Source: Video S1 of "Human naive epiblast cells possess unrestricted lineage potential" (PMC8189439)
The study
The authors culture human naive pluripotent stem cells, counterparts of the pre-implantation epiblast, with different signalling inhibitors and ask which early embryonic lineages they can enter.

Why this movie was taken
To follow live cells after the switch from self-renewal medium (PXGL) to N2B27 with PD (PD0325901, MEK/ERK inhibitor, 1 µM) and A83 (A83-01, blocks Nodal signalling, 1 µM). The cells are HNES1, an embryo-derived naive line, with an mKO2 fluorescent reporter knocked in at GATA3, a transcription factor used as a lineage marker. This movie is phase contrast only, greyscale, single panel; the reporter is in a companion movie (Video S2). There are 73 frames, so about 1 h apart if evenly spaced. A scale bar is drawn but its length is not given. The text does not identify the individual cell types visible in the frames.

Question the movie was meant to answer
Do the shape, arrangement and number of the cells change during culture in PD+A83, and if so how and when?

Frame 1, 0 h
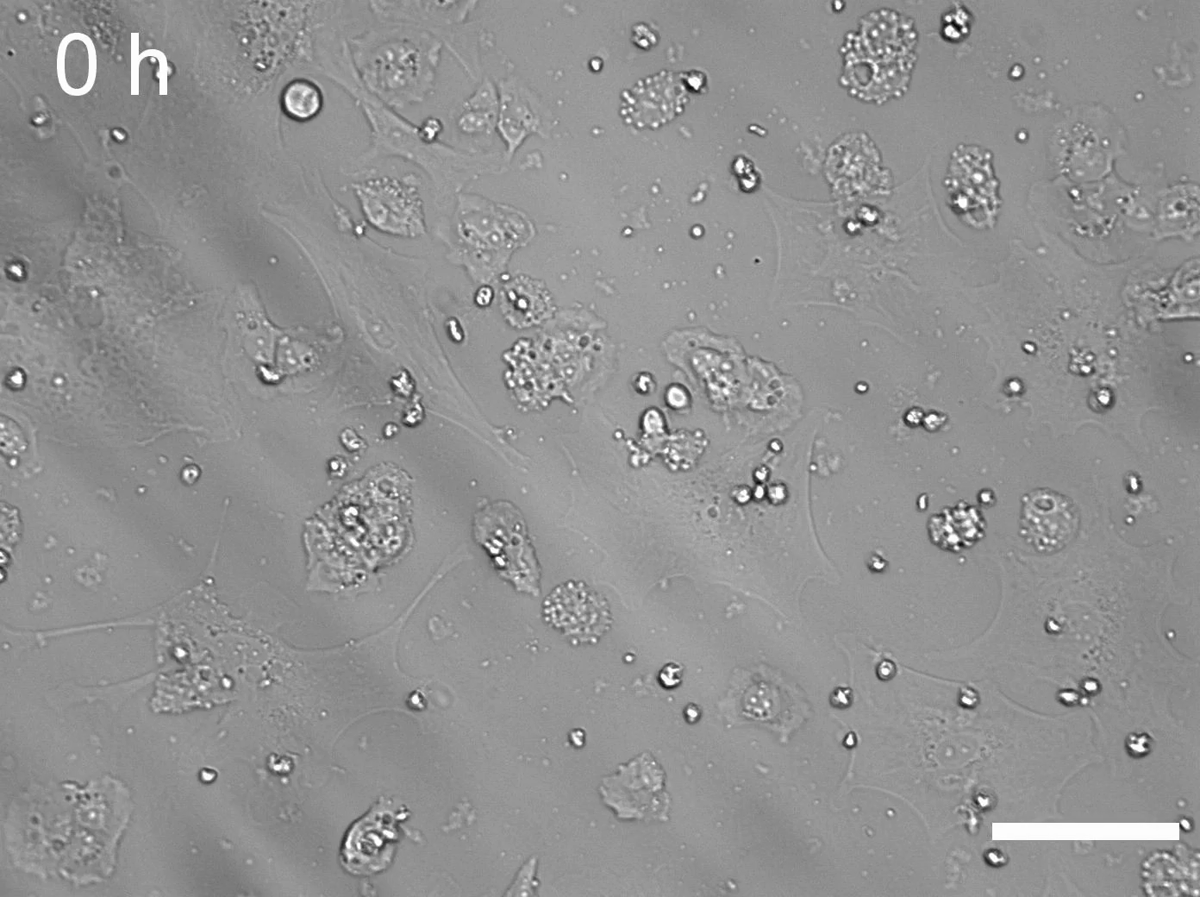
The system is a sparse culture of human naive pluripotent cells, in vitro counterparts of the pre-implantation epiblast, just moved out of self-renewal. In PXGL, LIF together with inhibition of MEK, tankyrase and PKC holds the naive transcription network in place. In PD+A83, MEK/ERK stays blocked, but LIF and the other two inhibitors are gone and A83-01 now silences the Activin/Nodal receptors, whose signalling supports that network (PMC8410071). In other work, MEK inhibition itself favours trophectoderm and the tankyrase inhibitor counters this by restraining YAP rather than through Wnt (PMC9845734), so the switch removes a brake as well as a support. The movie asks whether cells released this way change form, association and number; in the human embryo GATA3 marks trophectoderm, but the reporter is not shown here.

At the start the cells have attached but built almost no tissue. Most compact, granular cells sit alone or in groups of two or a few, some still rounded and others flattening with a thin lamella around a thicker, vesicle-rich centre, as expected soon after dissociation and plating. Beneath and between them lie much larger, very thin cells with long curved edges, probably feeder fibroblasts carried over from routine culture, though differentiated human cells cannot be excluded. The small refractile bodies are probably dead cells and fragments from plating. No epithelial sheet or domed colony is present, so this is the low-density baseline.

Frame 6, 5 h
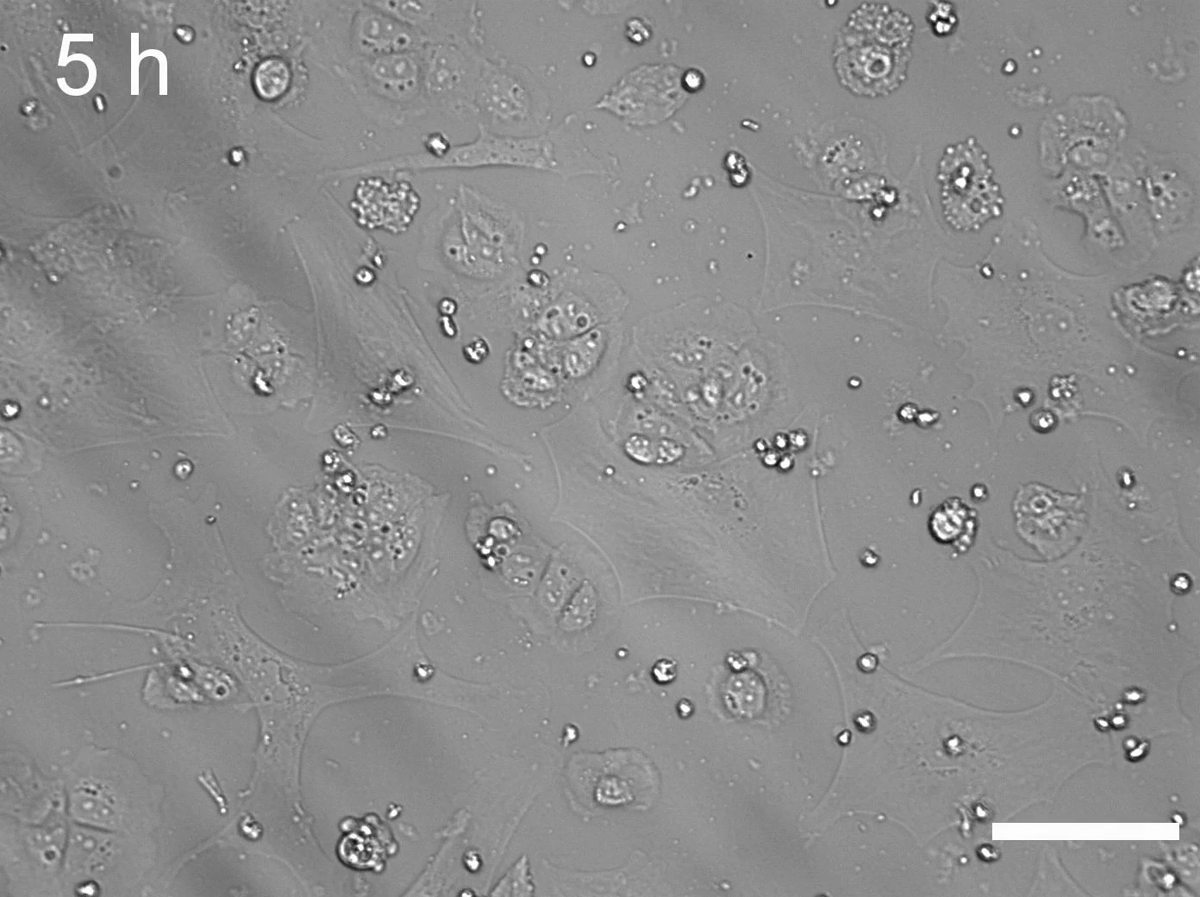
The naive cells are spending these hours attaching to the substrate and to each other. Adhesion and actin-driven lamellae pull many of them flat, so nuclei and nucleoli come into view within broad, thin margins. Neighbours seal into groups of two to several cells with straight shared borders, probably cadherin-based junctions under tension. In one case a rounded body touches an elongated neighbour at 1-2 h, flattens by 4 h and is two bordered cells by 5 h, giving a chain of at least three. Either it was a doublet hidden by its blebs or it divided; no rounding or chromatin plate is caught. This is too early and too generic to credit to PD+A83, since recovery from plating would look similar.

The settling is uneven. Several single cells stay covered in blebs, and others smooth over and then bleb again, which suggests fluctuating actomyosin contractility, although some may be dying. So part of the granularity I called vesicle-rich at 0 h was probably surface blebbing. The groups cover more area mainly by spreading and joining. More cells become countable, but flattening alone could reveal them, so a true rise in number is not yet shown.

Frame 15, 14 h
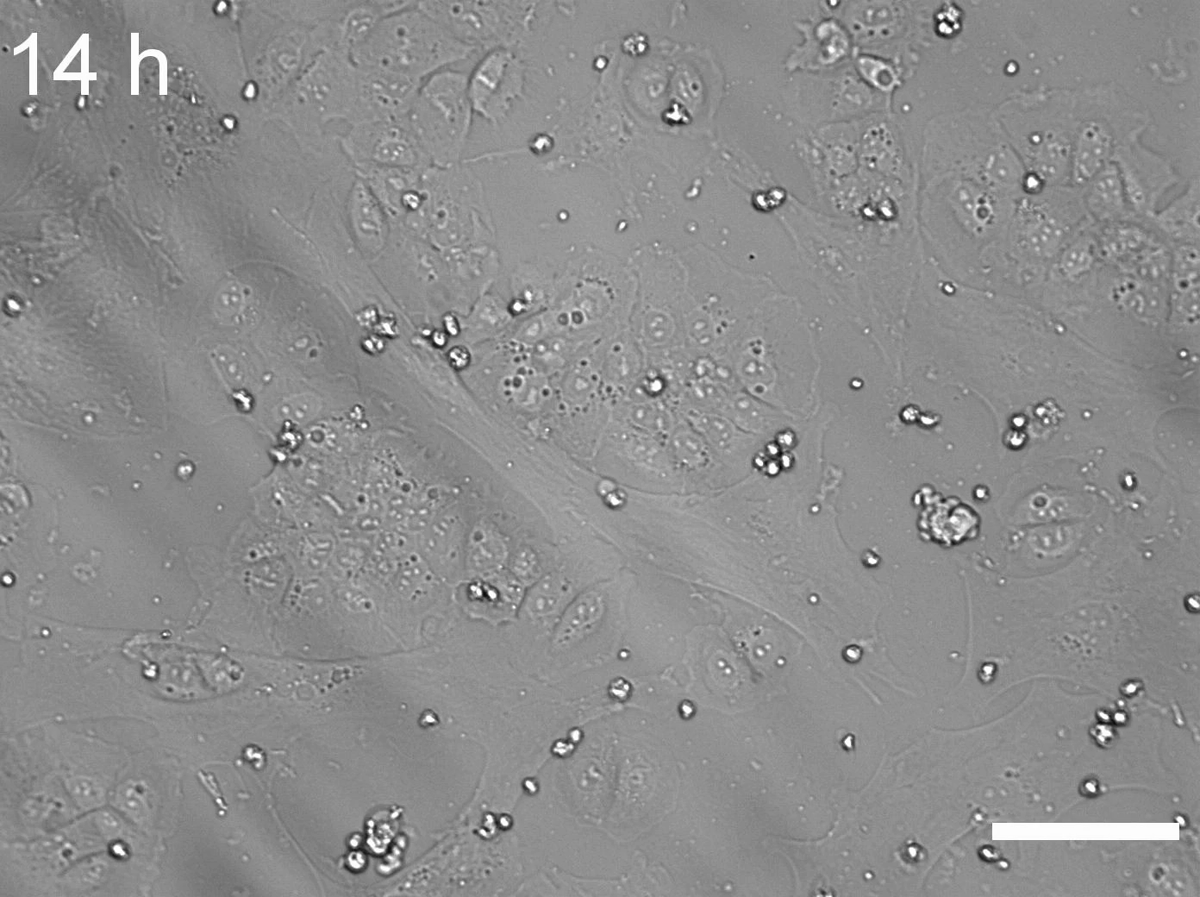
The naive cells are now dividing, so cell number rises along with spreading, and MEK inhibition has not stopped the cycle. Below the centre, one cell rounds up at 6 h, is covered in blebs at 7 h and is a flat pair by 9 h; a flat neighbour rounds up at 8 h and is two spread daughters by 9-10 h. Near the top, another is rounded at 11 h, blebbed at 12 h and a pair by 13-14 h. Not every cell rounds fully: one flat cell near the top shows a chromatin plate at 13 h and two separating daughters at 14 h. Rounding and blebbing fit rising cortical tension as a cell divides and respreads. This revises my 5 h suspicion of death, since another heavily blebbed cell also gives way to a healthy pair by 9 h, although two persistently blebbed bodies still look moribund.

Meanwhile lamellae carry neighbouring groups into contact. The two central clusters meet by about 10-11 h and form one low sheet by 14 h, its nuclei spread in a single plane. The cells are probably favouring substrate adhesion over doming, an early epithelial arrangement that does not by itself reveal lineage.

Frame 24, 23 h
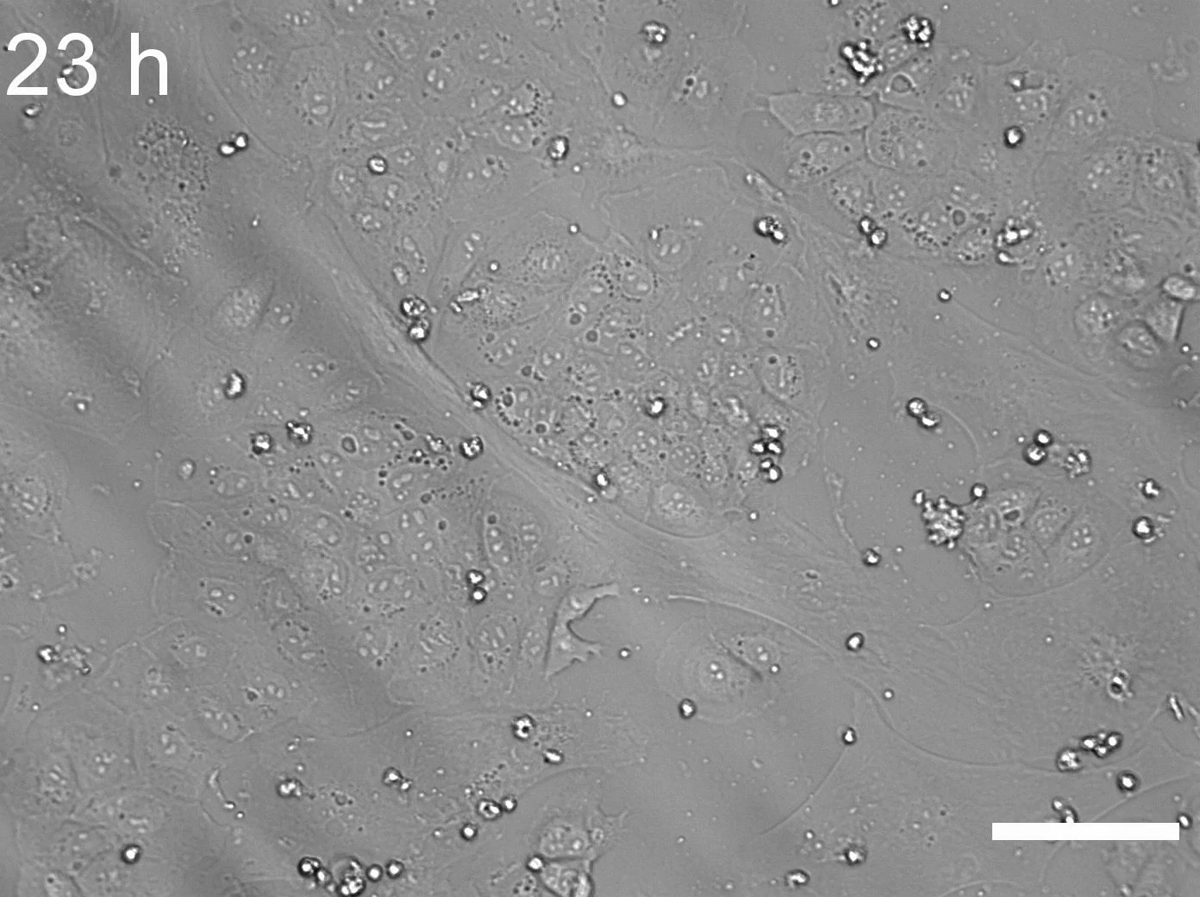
The cells are turning separate islands into broad epithelial-like sheets by spreading and proliferating together. The central sheet and the group above it close most of the gap between them as thin lamellae advance from their edges, while the lower sheet spreads toward the corner group until little open substrate remains between them. Division contributes directly: in the lower sheet one flat cell carries a chromatin plate at 20 h and is two cells with a fresh straight border by 21 h, without rounding up.

The flat pair on the right stays two-celled to 20 h, shows new borders at 21 h and is a tight group of about five by 23 h. At least one sister has probably divided, but the group may also gain a cell from beside it: a smooth body inside the neighbouring blebbed mass moves to the island's edge at 21-22 h and a flat nucleus lies there by 23 h. So that mass was not wholly dying; its granular remainder stays whole, while the other blebbed body, at lower left, has fragmented. The isolated pair below centre remains two cells throughout, so cycling is uneven.

Nuclei stay mostly in one plane, supporting monolayer growth over doming. The long fibroblast-like cell still separates the central and lower sheets, probably acting as a barrier. Many sheet cells retain dark round inclusions, possibly lipid droplets or vacuoles. Lineage remains undetermined.

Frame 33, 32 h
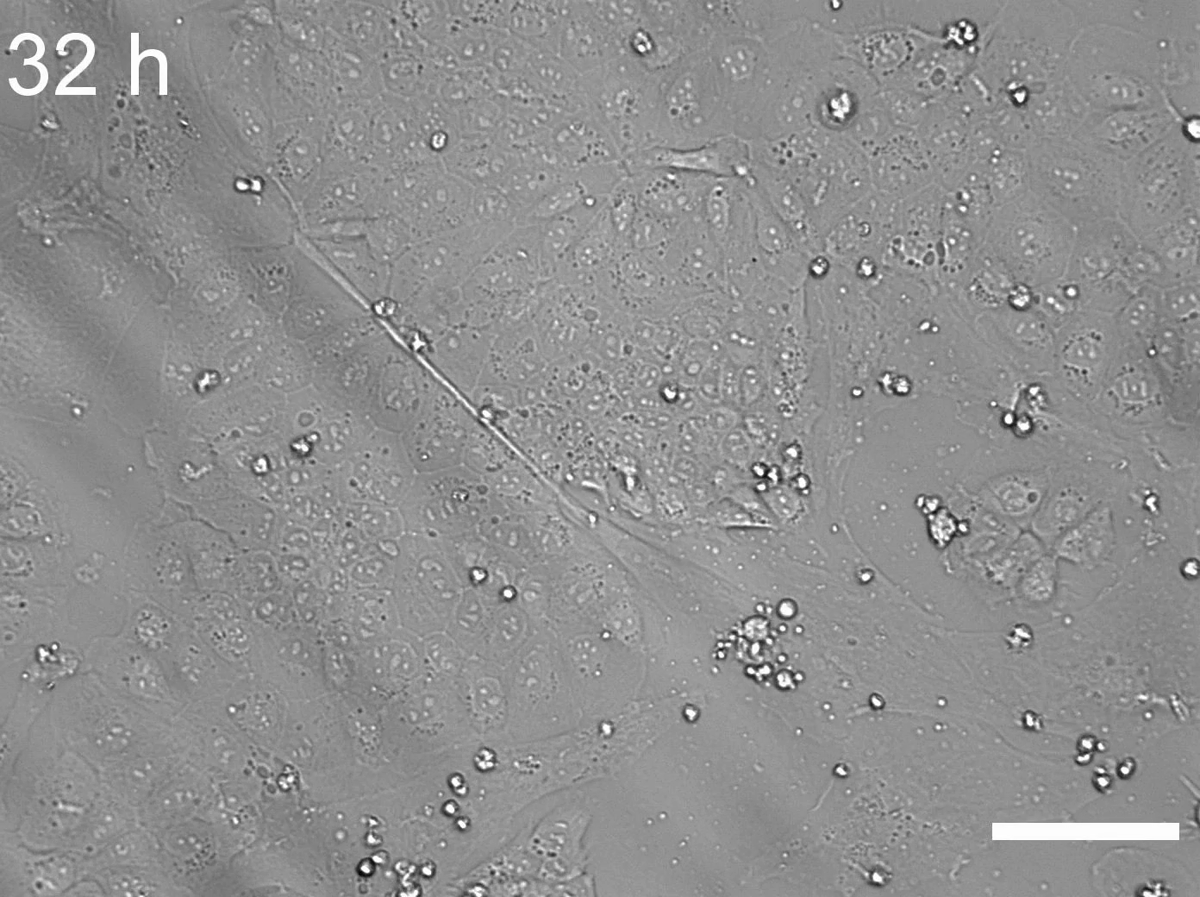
The epithelial-like sheets are becoming almost continuous across the upper and left field, while cells outside them fare unevenly. Lamellae from the central sheet and its upper neighbours meet around a spindle-shaped cell, leaving a low mosaic of nuclei. The fibroblast-like cell between the central and lower sheets narrows into a taut cord by 28-32 h, probably through its own contraction and crowding by both sheets, so its barrier is now much thinner. Bar-like chromatin in a few flat sheet cells suggests metaphase, but I cannot follow those divisions through.

The isolated pair below centre retracts by 26 h, rounds up at 28-29 h, blebs at 30 h and is fragments by 32 h. That outcome fits apoptosis better than mitosis, perhaps because these cells lacked the support of a sheet. Contraction alone is not fatal: the angular cell bordering the lower sheet at 23 h is replaced by flat cells at 24 h, probably by respreading. The right-hand island survives with about six cells, some now angular and pulled in. In the companion reporter movie (Video S2), which shows this same field, GATA3 signal first creeps above background in the central sheet at about 30 h and is still at background in the lower sheet, so the flat sheet forms before clear reporter expression.

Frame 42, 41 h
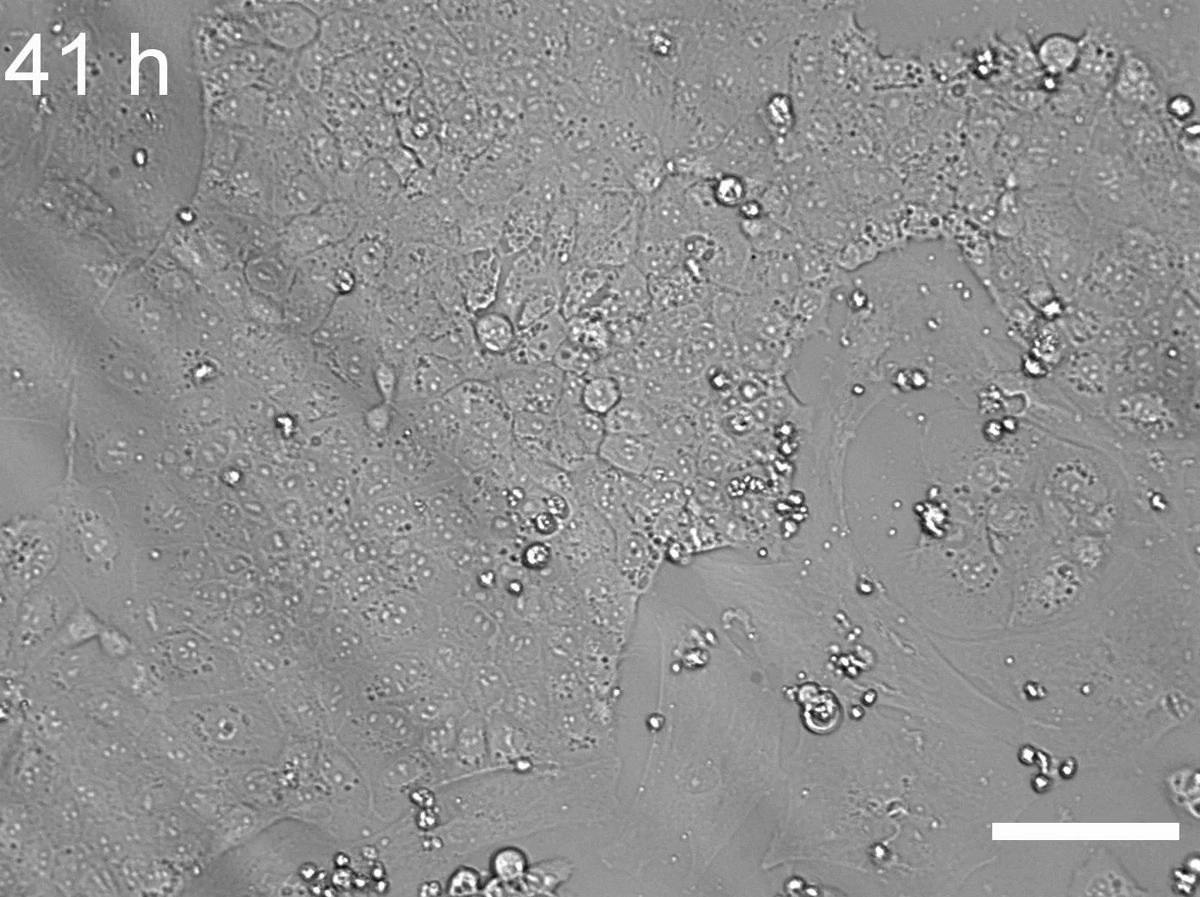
The two large sheets have fused into one epithelial-like layer, now holding itself under tension. The fibroblast-like cord still separates them at 34 h but is gone by 35 h, after which nuclei run continuously across its former path. It probably lost anchorage and recoiled or was displaced; granular debris near its lower end could mean it died, but its fate is not visible.

From about 36 h, the sheet's free margins sharpen into smooth, inward-curving edges beside the right-hand opening, at the lower notch and, by 40 h, at the upper left. In other epithelia such arcs reflect actomyosin cables pulling between anchor points, so expansion has partly given way to local retraction.

By 41 h, central cells show crisper borders and some are smooth and round, consistent with mitotic rounding, though extrusion is possible. A granular one nearby looks more like a dying cell. The right-hand island, angular at 35-36 h, has respread, so its contraction was reversible. The same cells are switching on GATA3: in the companion reporter movie about a third of the tissue area is above background by 41 h, strongest in the central sheet, just emerging in the island. That fits entry toward trophectoderm, though one marker does not prove it.

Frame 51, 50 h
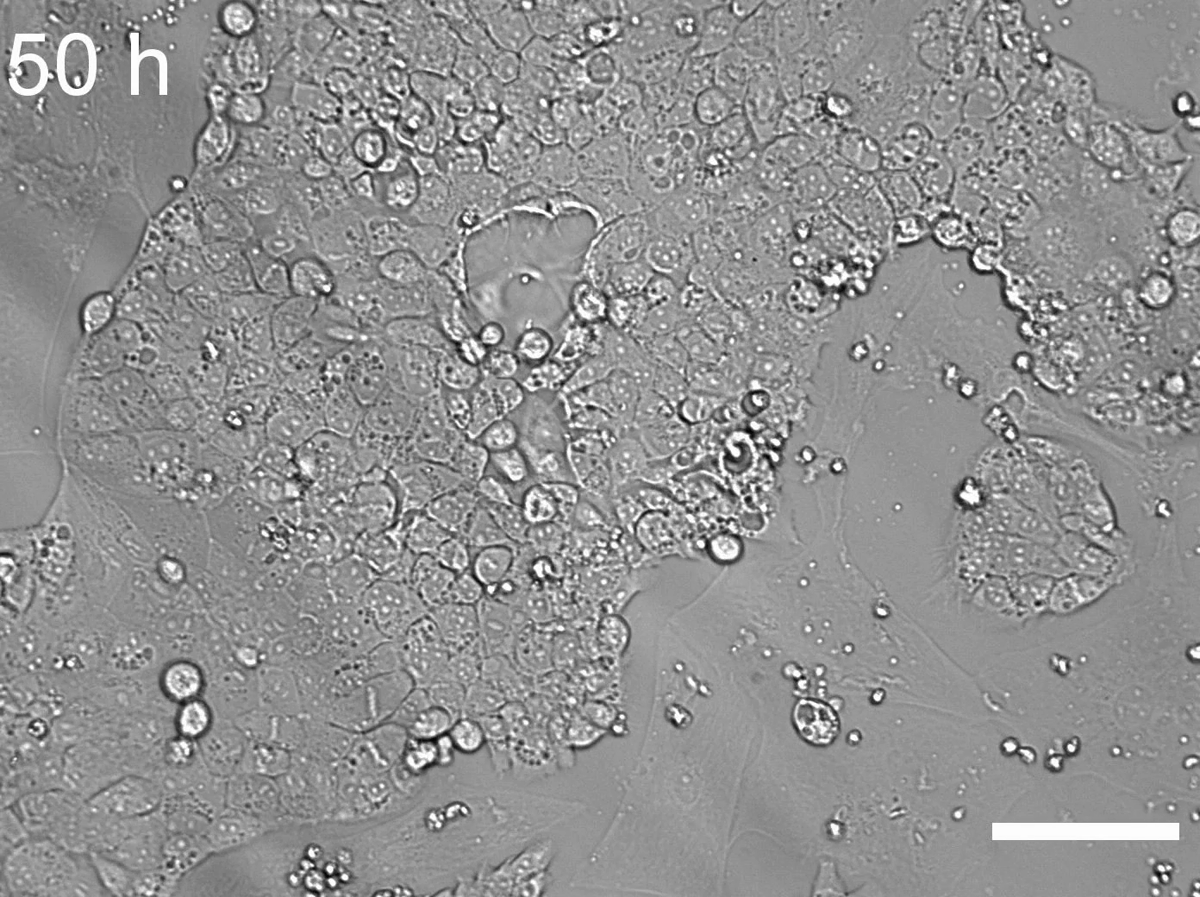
The continuous sheet is now remodelling into shorter, more sharply bounded cells, and the tension noted at 41 h has opened it from within. Central gaps bridged by fine strands at 41-43 h merge into a scalloped hole by 44-45 h, which enlarges with a smooth upper rim by 50 h, when a second opening lies below it. Local loss of adhesion under actomyosin pull probably explains this; a thin cell, possibly a feeder, is exposed in the hole. Some crisp borders I noted at 41 h were therefore probably early separations.

The compaction spreads from about 46 h and is strongest by 48-50 h. The right-hand island shows it independently, angular at 44 h and tight and rounded by 50 h, while still dividing: a rounded cell at its edge carries a chromatin plate at 45 h, and another shows two parallel chromatin bars, an anaphase, at 47 h. The pair at lower left stays rounded for about 4 h, favouring detachment. Beside the right-hand notch, a small vacuole with a body inside appears at 48-49 h and is a ring-walled cavity by 50 h.

GATA3 activation accompanies this. In the companion reporter movie the signal covers about 60% of the tissue area by 47 h and the island has joined in, so compaction coincides with a shared change of state, probably toward trophectoderm, although timing alone does not make one cause the other.

